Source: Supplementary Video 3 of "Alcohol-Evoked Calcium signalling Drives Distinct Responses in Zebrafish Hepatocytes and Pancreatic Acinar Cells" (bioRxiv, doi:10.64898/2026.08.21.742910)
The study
The authors use zebrafish larvae to ask how calcium signalling takes part in the response of liver cells (hepatocytes) and pancreatic acinar cells to acute alcohol. One part tests drugs acting on TRPML1, a lysosomal calcium channel.

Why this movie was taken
It is the vehicle (DMSO) control for larvae given the TRPML1 agonist ML-SA1. No alcohol treatment is mentioned for it. The larva is 6 days post-fertilization, Tg(fabp10a:GCaMP6s): hepatocytes express the calcium indicator GCaMP6s (green, brighter when calcium rises). The paper does not identify the green signal outside the liver. Larvae for GCaMP6s imaging were immobilised with tubocurarine in agarose and filmed live by confocal microscopy, as Z-stacks every 45 s shown as maximum-intensity projections. Single panel; 14 frames; printed clock (min:s) from 00:00 to 09:45. The scale bar has no printed length; the matching figure uses 20 µm, so the same length here is likely but not confirmed. The treatment is not printed on the frames; it is taken from the text and file name.

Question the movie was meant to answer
How does GCaMP6s fluorescence in individual hepatocytes behave over about 10 min in a vehicle-treated larva?

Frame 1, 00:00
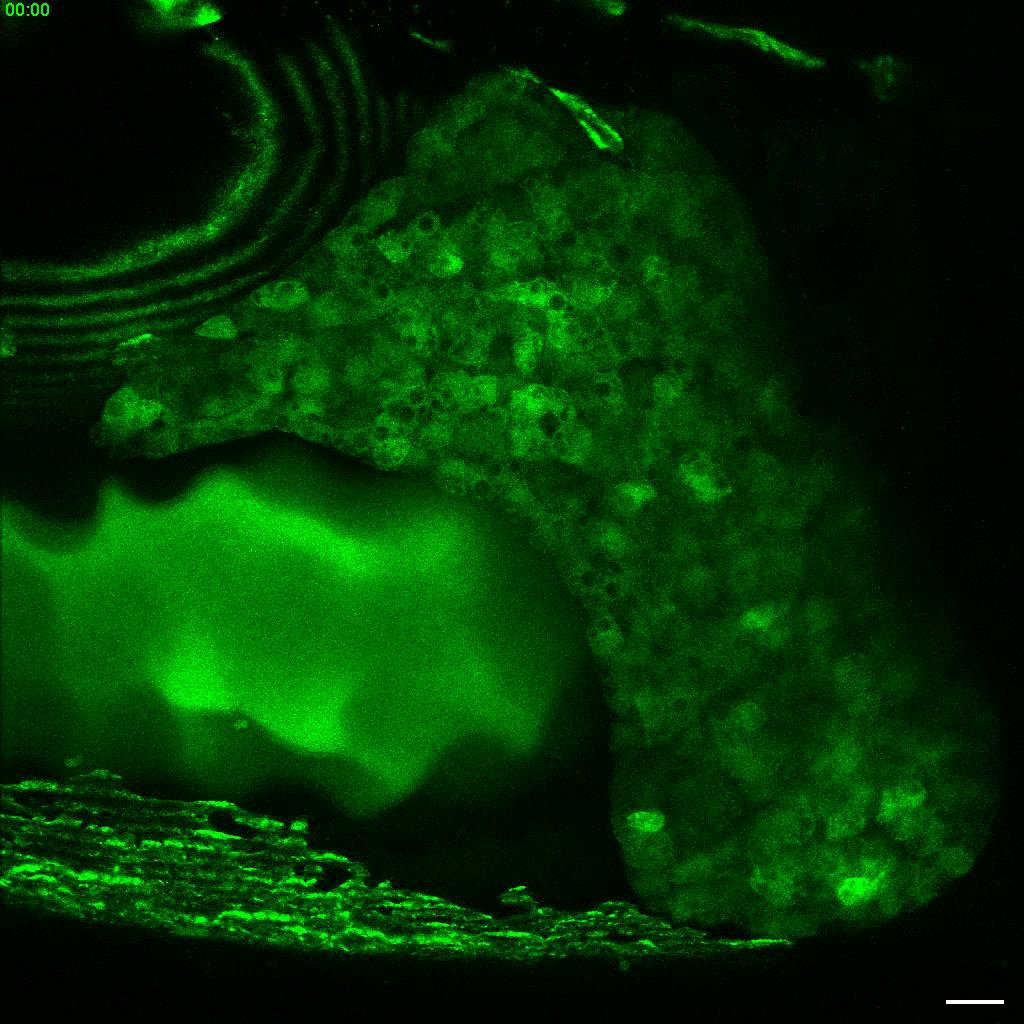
The liver of this 6-day larva is a sheet of packed hepatocytes wrapped around what is probably the intestinal bulb, whose diffuse glow is likely luminal autofluorescence rather than calcium; the unlabelled gut wall would be the dark gap between them. The curved, ringed structure at the other side of the liver is probably the reflective swim bladder. In hepatocytes generally, hormones and ATP trigger IP3-driven calcium release from the ER, gap junctions can pass the signal to neighbours, and pumps then restore low cytosolic calcium. Lysosomes form a smaller store, which TRPML1 can open. This larva received only DMSO, so it tests how much hepatocyte calcium changes without the agonist, and 45 s sampling will miss or blur brief spikes.

At the start, most hepatocytes hold a dim to moderate GCaMP6s signal, while scattered single cells are much brighter, including one near the far tip of the lobe and some at the gut-facing margin. Their neighbours are dim, so no coordinated wave is evident. One frame cannot separate high calcium from uneven indicator expression or depth; only changes over time can. Many cells contain sharp, round spaces that exclude the indicator, probably lipid droplets or other vacuoles, with some possibly nuclei.

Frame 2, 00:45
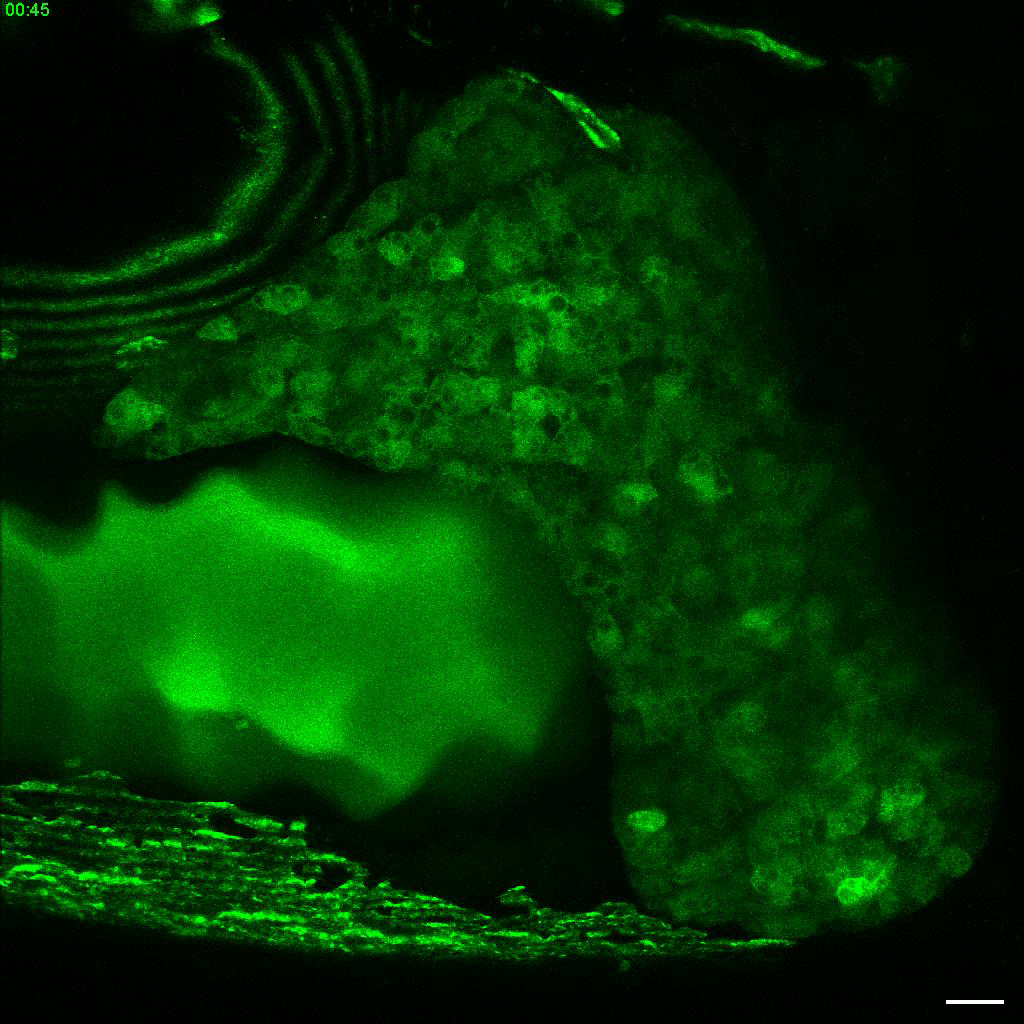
The hepatocytes hold nearly the same calcium pattern over this interval, with no new flash and no wave passing between neighbours. The cells that stood out at the start are still the bright ones: the cell near the far tip of the lobe, the one at the gut-facing margin above it, and several scattered through the middle of the liver. Hepatocyte calcium spikes usually rise and fall within seconds to tens of seconds, so brightness that stays in the same cells probably reflects higher indicator expression or a steadily raised baseline more than spikes caught by chance. Repeated spiking that happened to be sampled high twice is still possible.

The small differences, such as vacuole outlines sharpening in cells beside the swim bladder and blurring along part of the gut-facing edge, fit a slight shift of the liver through the imaged depth, so they should not be read as calcium changes or as vacuoles forming or disappearing.

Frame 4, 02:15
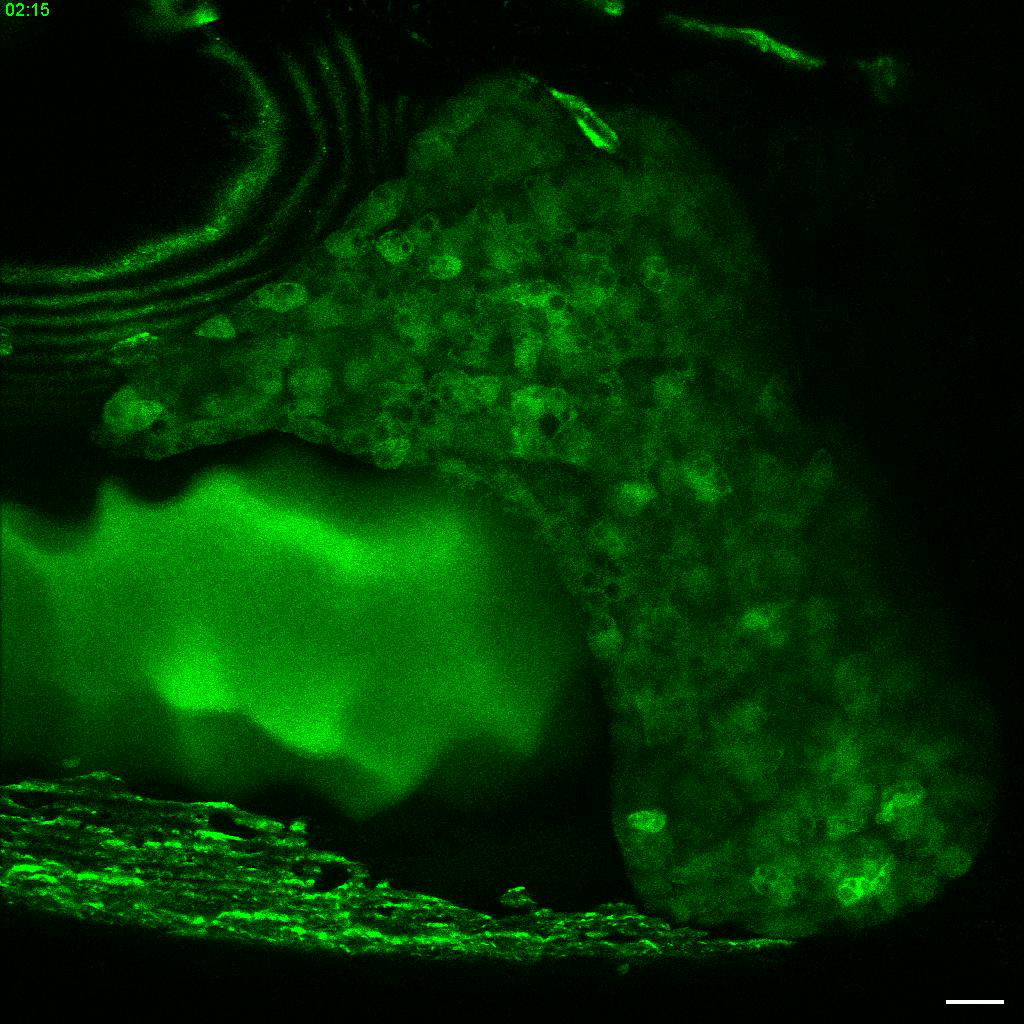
One hepatocyte in the middle of the liver raises its calcium at 2 min 15 s: a dim cell lying between two bright ones brightens by about a third over its earlier level. The rise fills the cell, while the surrounding tissue stays within about 2% of its own level, so this is a single-cell event and not a wave through coupled neighbours. A brief release from the ER or another store is the likely source, but GCaMP6s does not report which store opened. DMSO alone therefore does not abolish, or need TRPML1 agonist for, a spontaneous rise in a resting liver cell.

Most other hepatocytes keep their pattern, and the same scattered cells at the far tip, at the gut-facing margin and beside the swim bladder have stayed bright in every sample so far, which favours higher indicator expression or a sustained calcium baseline. The liver as a whole has dimmed by about 10% since the start, fastest in the part beside the swim bladder, which fits bleaching plus a small change in imaged depth better than calcium falling everywhere at once. The modest fading of a compact cell near the swim bladder follows that shared trend.

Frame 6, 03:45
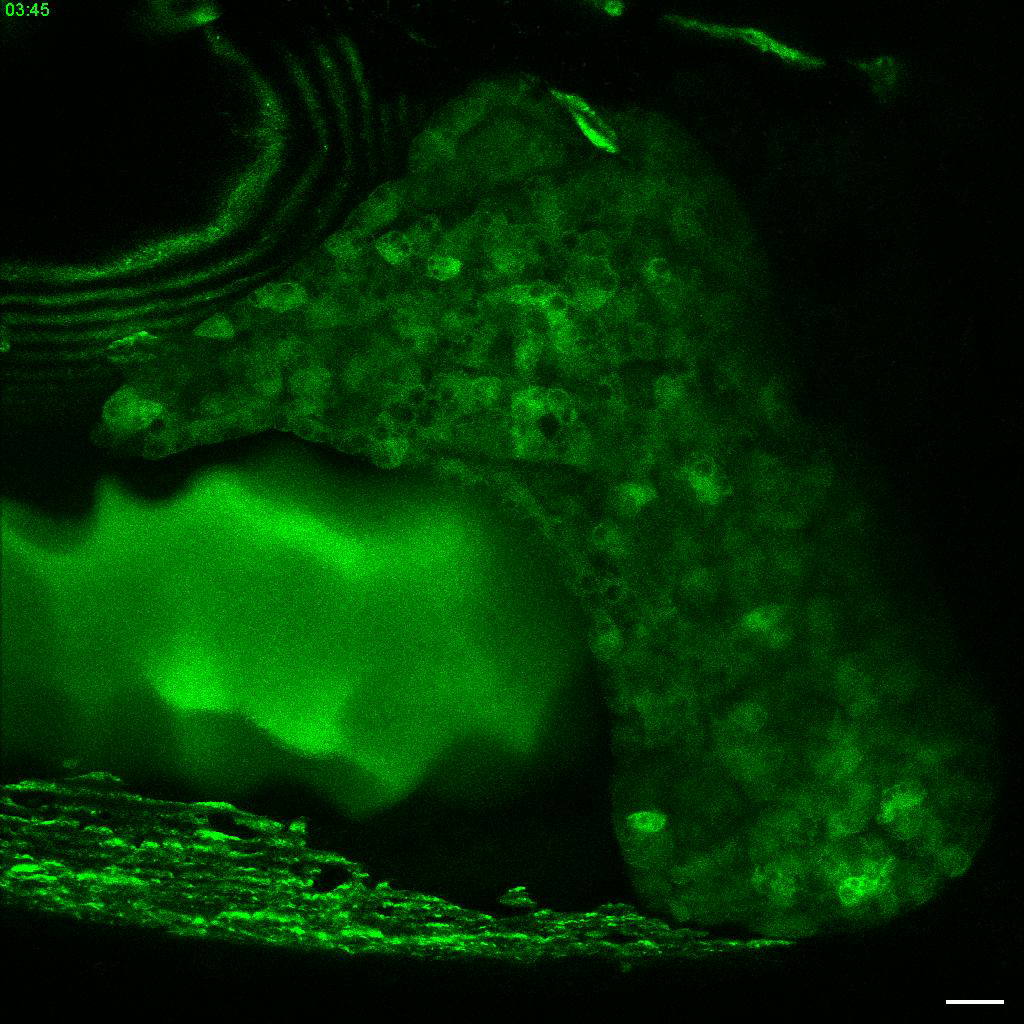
The mid-liver hepatocyte that flashed at 2 min 15 s returns to rest: it is still about 10% above its resting level at 3 min and back to it at 3 min 45 s, so its pumps clear the calcium within about a minute and a half. GCaMP6s itself releases calcium in about a second or less at room temperature (PMC5138832), so the remaining signal at 3 min reflects calcium that is still raised or released again, not a slow indicator. A second dim hepatocyte, nearer the outer surface of the liver, brightens by about a fifth to a quarter at 3 min around an unchanged dark centre, probably its nucleus or a vacuole, and is back at rest by 3 min 45 s. The two cells are separate and fire at different times, so each seems to act alone.

The persistent bright cells at the far tip, along the gut-facing margin and beside the swim bladder do not take part, which leaves stable differences in expression or resting calcium as their best explanation. The compact cell near the swim bladder looks a little brighter, by about 5%, as sharp indicator-free spaces appear in it. A calcium rise alone would not redraw these outlines, so a slight shift in depth is the safer reading there.

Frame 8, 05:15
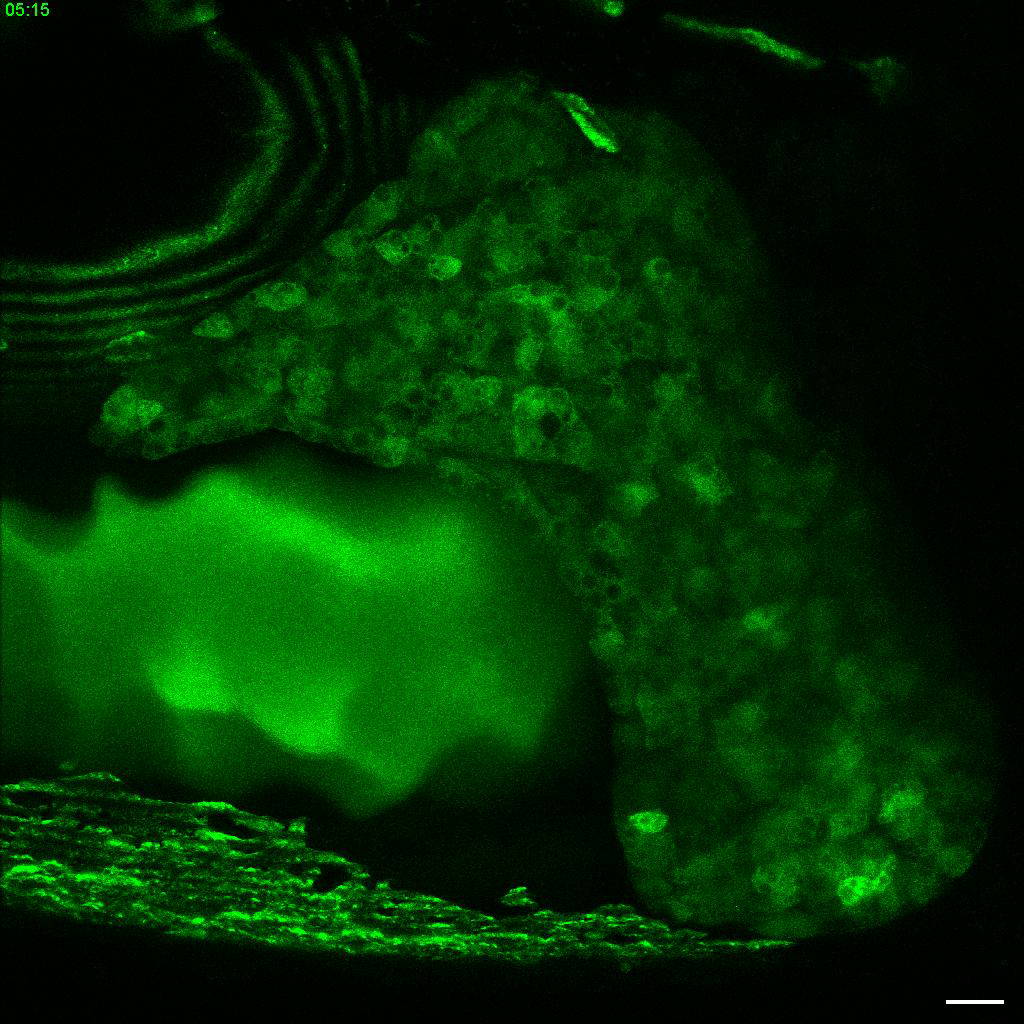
A dim hepatocyte wedged between two bright ones beside the swim bladder brightens by roughly 15% at 5 min 15 s, the only local rise in this interval. It could be a small calcium transient like those caught earlier in other cells, but it is weaker, this cell has been brightening slowly, and it lies where drift shows most clearly, so it is a candidate and not a firm event. No rise passes to its neighbours.

Elsewhere the hepatocytes hold their pattern, including the bright cell on the gut-facing margin. The bright cell at the far tip looks slightly more intense, by only a few percent, and a side branch of it by somewhat more, which is too small and too local to call a calcium rise when outlines in other parts of the liver sharpen or blur at the same time. The gut contents keep almost the same shape and glow, so no strong gut contraction was caught that might explain the drift. More than five minutes under DMSO thus shows rare, brief, single-cell calcium rises on a largely quiet background; others may have fallen between samples.

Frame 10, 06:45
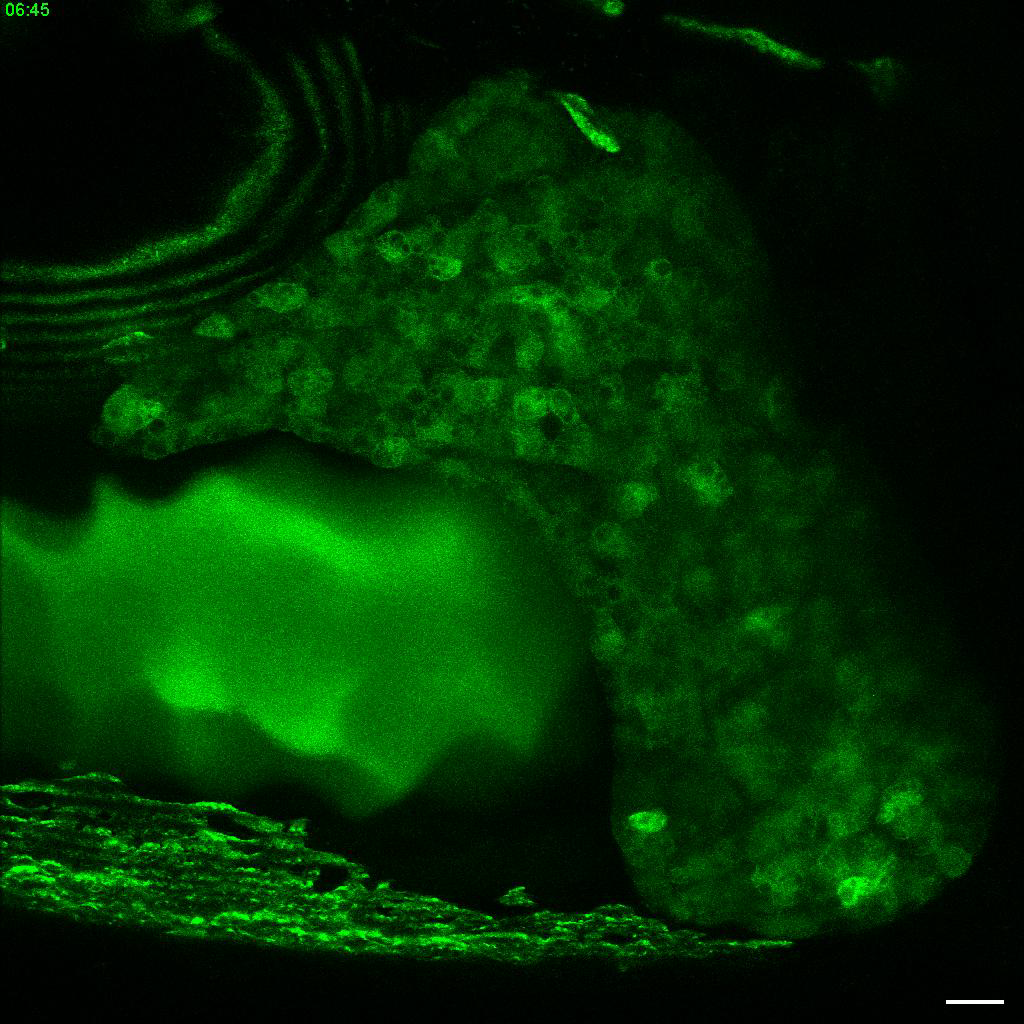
Two hepatocytes raise calcium in the same sample, at 6 min 45 s: a vacuole-filled cell close to the gut-facing margin brightens by about 25%, and a dimmer cell on the far side of the lobe, several cell diameters away, by about 22%. In the vacuole-filled cell the cytosol between and beside the vacuoles lights up while the vacuoles keep their places, and the surrounding tissue does not brighten, so this is a change in calcium and not in depth. The distance between the two cells, with no rise in the cells between, argues against a gap-junction wave; they probably fired independently within the same 45 s. The ring-shaped cell near the outer surface that rose at 3 min also brightens again, by about 10%, at 6 min, so the same cell may spike repeatedly, though this second rise is near the limit of what can be trusted.

The persistently bright cells at the far tip and gut-facing margin keep their signal. The liver as a whole does not climb in brightness, as injured cells that lose calcium control generally would, so DMSO, mounting and laser exposure are probably not causing widespread calcium overload. The large indicator-free space in a mid-lobe cell keeps its angular shape and does not shrink.

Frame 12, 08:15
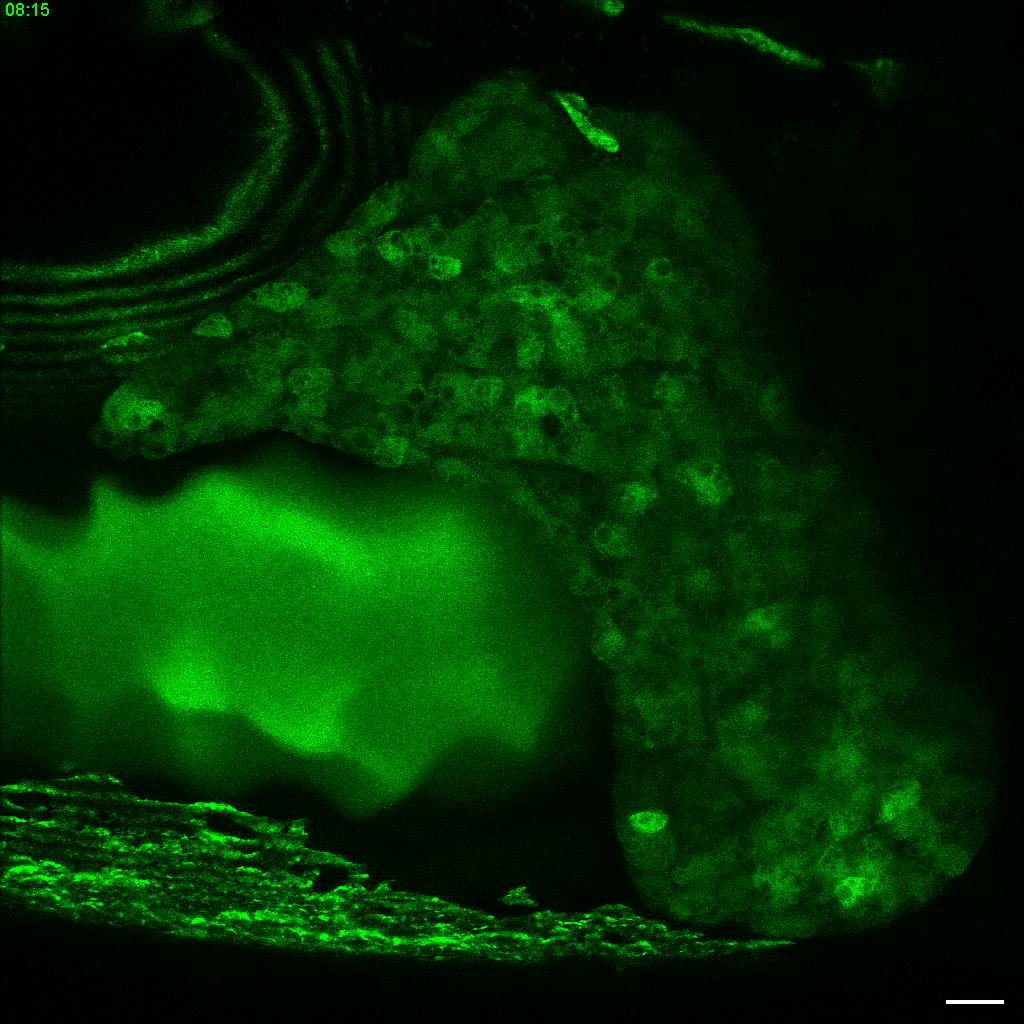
Both hepatocytes that flashed at 6 min 45 s are back near rest at 7 min 30 s, so each high-calcium state was seen in one sample only. Another single hepatocyte then takes a turn: a dim cell just inside the gut-facing side of the lobe brightens by about 25% at 7 min 30 s and has returned to rest by 8 min 15 s, with its neighbours unchanged. Separate cells rising at different moments fit spontaneous, cell-autonomous store release better than a shared hormone signal, which in mammalian liver tends to produce waves across many cells (PMC6180170).

The bright cell near the far tip looks dimmer and less compact at 8 min 15 s, but the cell as a whole loses only about 6%; most of the loss, about 20%, is in a side branch of it, while tissue a short way off brightens slightly. Opposite changes in adjacent tissue fit a small shift in depth better than the end of a calcium elevation, although a slow fall in this one cell cannot be excluded. A rounded cell at the gut-facing bend regains its ring shape, again probably because a nucleus or vacuole comes into the imaged depth.

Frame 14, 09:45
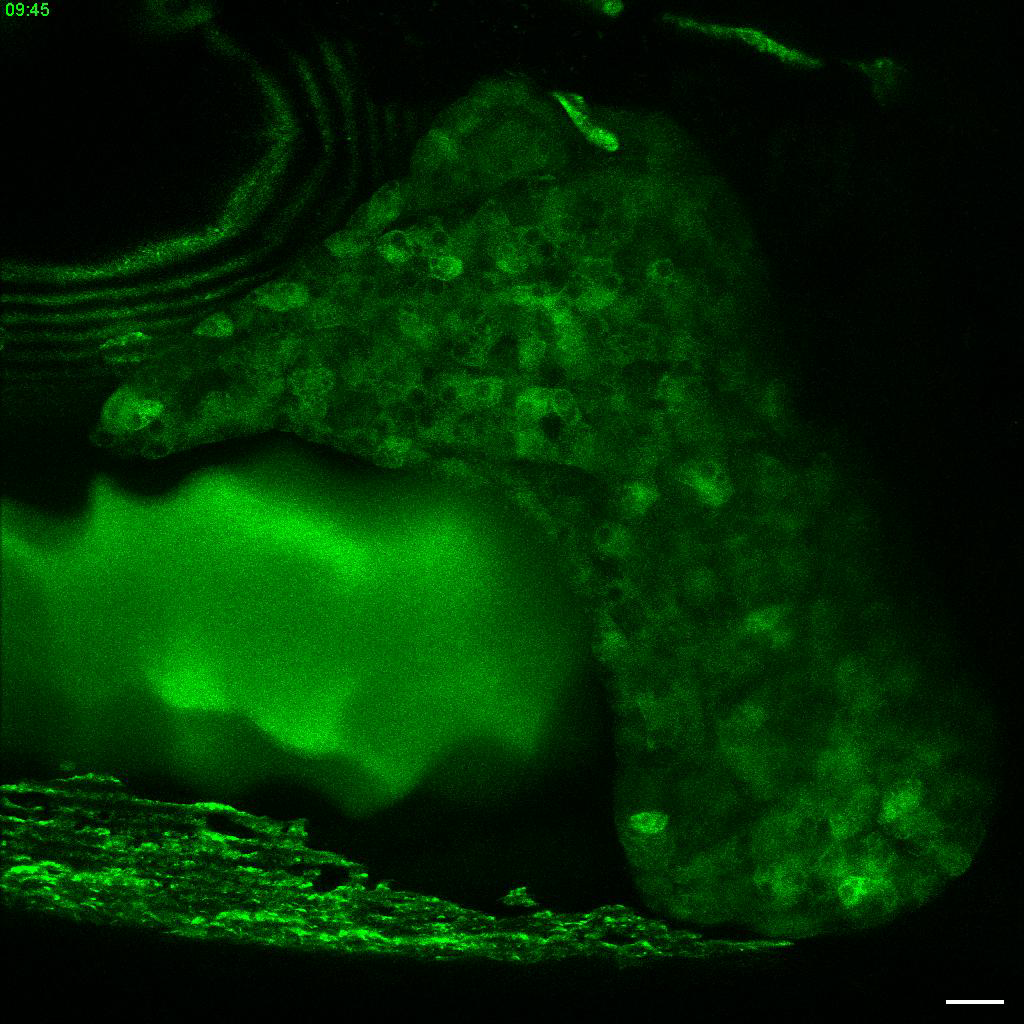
The hepatocytes end the recording quiet: no cell shows a clear calcium flash at 9 min or 9 min 45 s, and the cells that rose earlier stay near their resting levels. The bright tip cell, which looked dimmer at 8 min 15 s, is compact again by 9 min and shows a clear round, indicator-free space at 9 min 45 s. This redrawing of its outline favours drift in depth over a long calcium elevation ending, although a slow single-cell fluctuation remains possible. A ring-shaped cell at the gut-facing bend keeps its dark centre.

Across all 14 samples, the bright and dim cells keep their ranking, so expression or resting calcium probably sets the mosaic, while about five dim cells each showed at least one brief rise of roughly 20 to 35%, at different times and without spread. The liver also dims by about 17% overall, mostly in the first two minutes and most strongly beside the swim bladder, as bleaching plus drift would produce. In this DMSO larva, pumps and leak appear balanced in most cells, giving a quiet but not silent baseline for judging ML-SA1, and spikes briefer than 45 s could be missed.

